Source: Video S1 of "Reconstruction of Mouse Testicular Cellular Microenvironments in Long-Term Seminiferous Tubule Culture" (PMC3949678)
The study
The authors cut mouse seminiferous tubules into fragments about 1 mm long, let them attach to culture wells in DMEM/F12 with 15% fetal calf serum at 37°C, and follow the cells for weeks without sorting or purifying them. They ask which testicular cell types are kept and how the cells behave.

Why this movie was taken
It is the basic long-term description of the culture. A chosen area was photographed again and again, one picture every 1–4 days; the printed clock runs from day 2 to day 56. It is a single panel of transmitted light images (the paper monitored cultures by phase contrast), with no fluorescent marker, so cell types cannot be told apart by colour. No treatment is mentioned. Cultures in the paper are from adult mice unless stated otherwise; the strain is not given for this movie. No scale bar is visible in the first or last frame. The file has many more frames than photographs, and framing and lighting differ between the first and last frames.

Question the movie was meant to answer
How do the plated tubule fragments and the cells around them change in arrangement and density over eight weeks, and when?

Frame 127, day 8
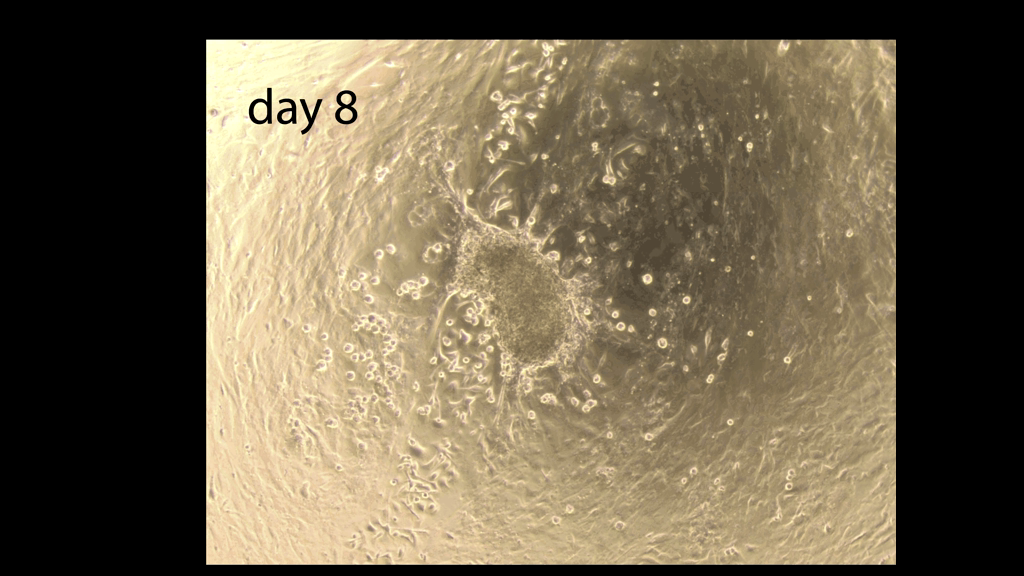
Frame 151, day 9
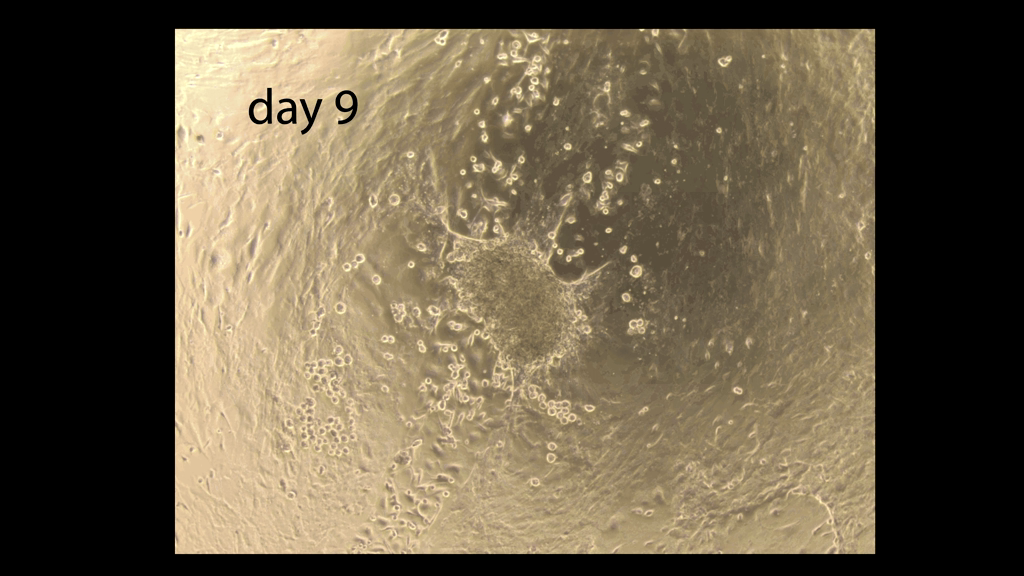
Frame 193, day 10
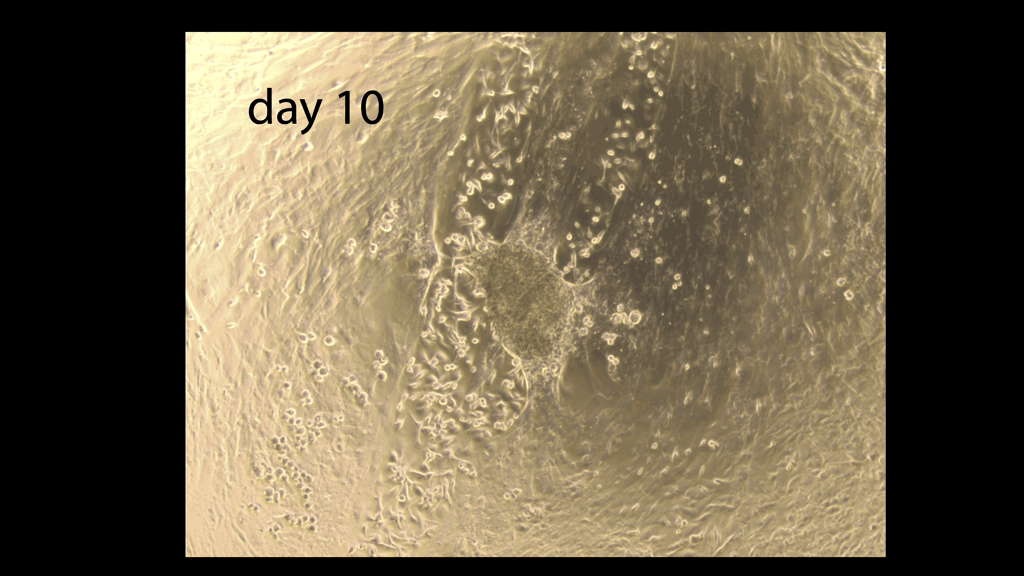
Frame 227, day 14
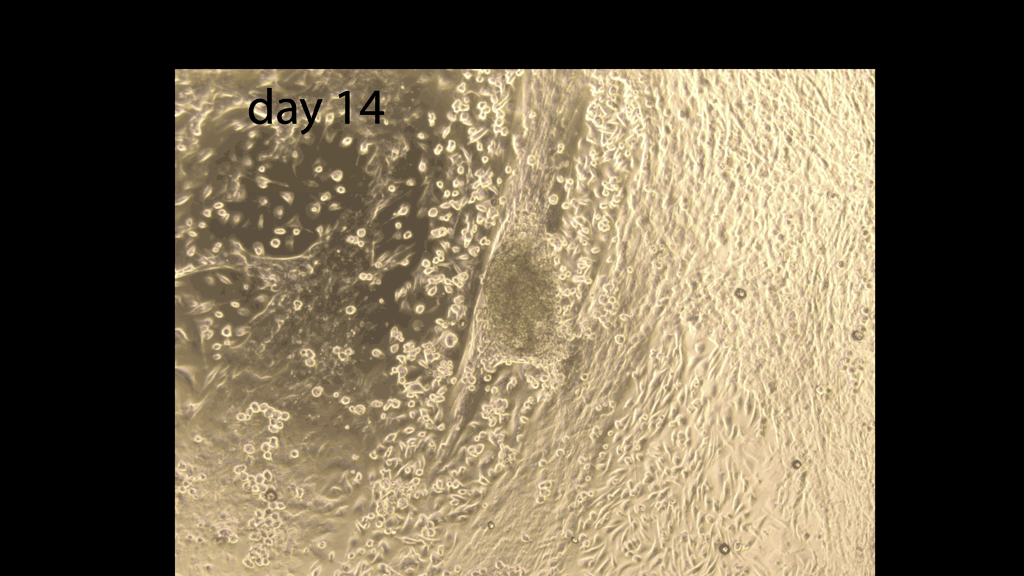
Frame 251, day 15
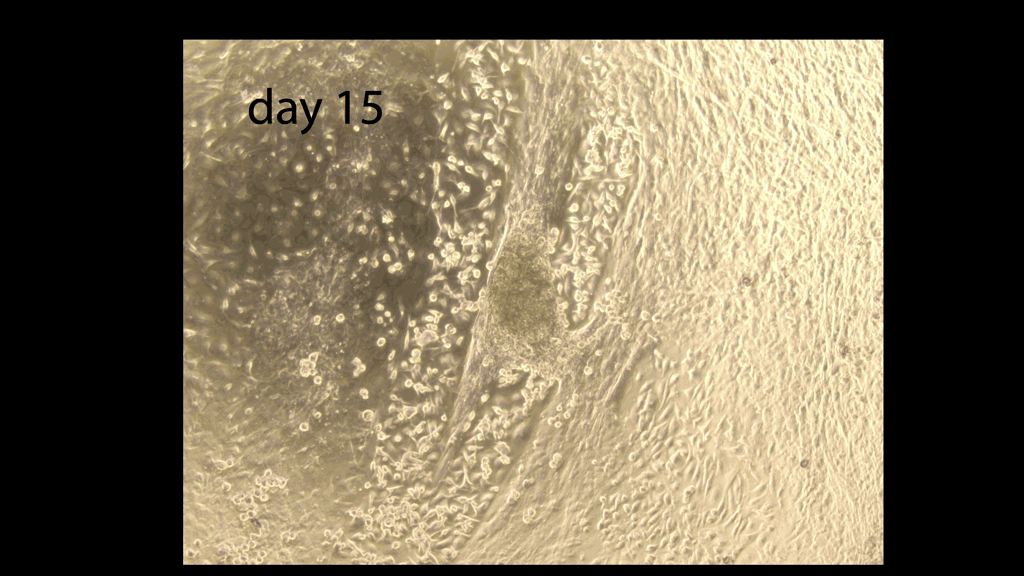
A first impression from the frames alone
Compact-cell lanes appear before the sheet edges that border them and outlast those edges. Seen in frames: round or compact cells already lie in bands leading from the fragment at days 8-9, before sharp sheet margins border the lanes at day 10. The lower lanes remain recognisable at days 35-39 after the sharp edge beside them at days 28-32 has gone, and a dense remnant persists to days 46-49. If the cells only filled tears, the edges should come first and the lanes should disperse when the edges leave. Inference: the cells may mark or create weak lines in the sheet, for example by proteolysis or poor adhesion, or may sit on a matrix track that holds them.

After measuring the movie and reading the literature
Compact-cell lanes last weeks; edge order stays unsettled
In a mouse testis-tubule culture, bands of compact cells form and last for weeks, but whether the cells or the sheet edges come first differs from place to place, and daily pictures cannot show whether the cells open the sheet.

What could not be tested comes first: no movie has a marker, a perturbation or hourly pictures of a forming lane, and the cell-exchange test failed its own control. The cause of the lanes is therefore open.

Pieces of mouse seminiferous tubule attach to plastic and send out a flat, contractile sheet. In Video S1 strips of compact, bright cells run above and below the main fragment. The first reader thought that these cells arrive before the sheet edges and stay after them, and so may mark or weaken the sheet.

The strips are real and lasting. They are clear by days 8-11, the lower ones are recognisable on days 35-39, and a compact island remains on days 46-49. Strips recur in 2 of 5 other movies opened: S4 from day 6 and S3 on days 9-10. They are not seen in S7, S2 or S8.

The order is mixed. Rimmed openings already touch the fragment on day 6 and recur on days 7-9, so margins do not begin on day 10. By eye, cells precede a rim at 3 of 5 sites: two far strips in S1 and the S4 band. One pocket is unresolved. One hole is sharply rimmed and nearly empty on day 10, with cells on day 11; but a fixed box there held 8, 8, 9, 7, 2 and 7 objects on days 6-11, so cells were there before it emptied. A sheet control box rose from 15 to 35 between days 10 and 11, so the counts settle nothing. Late on, the bright cable of day 32 is gone by day 35 while a border with flat sheet remains.

The best account, inferred, is a sheet that is thin, unclosed or withdrawing along these strips and leaves other cells exposed. The paper, the nearest one I opened, describes a network that tears and regrows, an actin-rich retreating frontier and Sertoli cells in thinner areas. S8 shows a cord baring floor. The 3 of 5 sites with cells first count against simple tearing and keep the reader's idea alive without testing it. A line in the plate is also possible, since bands slant alike in S1, S4 and S3, although S1 angles scatter.

Figure 2 prints the same photographs, lanes included; the passages read do not discuss lanes. What is left as new is small: strips that persist for weeks, sometimes before a rim. Hourly imaging on days 5-11 with actin and WT1 markers would settle the order.

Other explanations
1. Cells weaken the strip or hold it open (the reader's idea): about 18%. For: 3 of 5 sites show cells before a rim, and bands last weeks. Against: rims touch the fragment from day 6; one hole was nearly empty; no protease, adhesion or cell-type data.
2. Sheet tears, then cells fill it: about 10%. For: the day 10 hole, 1 of 5 sites. Against: 3 of 5 sites, and objects already in that box before day 10.
3. A line in the plate or matrix (scratch, pipette track): about 14%. For: long, fairly straight bands with similar slant in S1, S4 and, by eye, S3; S4 angles 0-15 degrees on days 6-11. Against: S1 angles scatter from -10 to 40 degrees on days 6-11 and no scratch is seen.
4. Shading or display artefact: about 3%. The lanes cross dark and bright areas and recur in S4.

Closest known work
Nearest paper opened: PMC3949678, the source. Same culture, same photographs, tearing contractile network with other cells in thin areas. Left as new: only that the compact-cell strips last weeks and that cells are seen before a rim in 3 of 5 sites.
Not opened, search text only: PMC10008632, contractile forces induce a hole in a smooth muscle sheet and clusters follow; no second-cell lanes in the text seen. PMC13469578, model of spontaneous hole formation in cell monolayers. PMC5708723 and PMC3610873, testicular cords in other cultures. Three searches were made, so absence from print is not shown.

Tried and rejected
Cell-exchange test by patch correlation failed its cross-day control: between neighbouring photographs (days 14-18) lane 0.36-0.37, sheet 0.27-0.32, fragment 0.28-0.33; far-apart pairs 0.28-0.35. It says nothing about exchange.
Band detector is only weakly specific: ratios 1.6-2.2 in S7, where no lane is seen, and in S1 days 11-16 the ratio is also only 1.9-2.4 although lanes are obvious.
Fixed-box counts are confounded by the sheet control rising 15 to 35 between days 10 and 11.
Video S2 as an hourly test: 3-week confluent culture without a lane.
My earlier reading that cells and edges simply arise together was narrowed after counting sites.

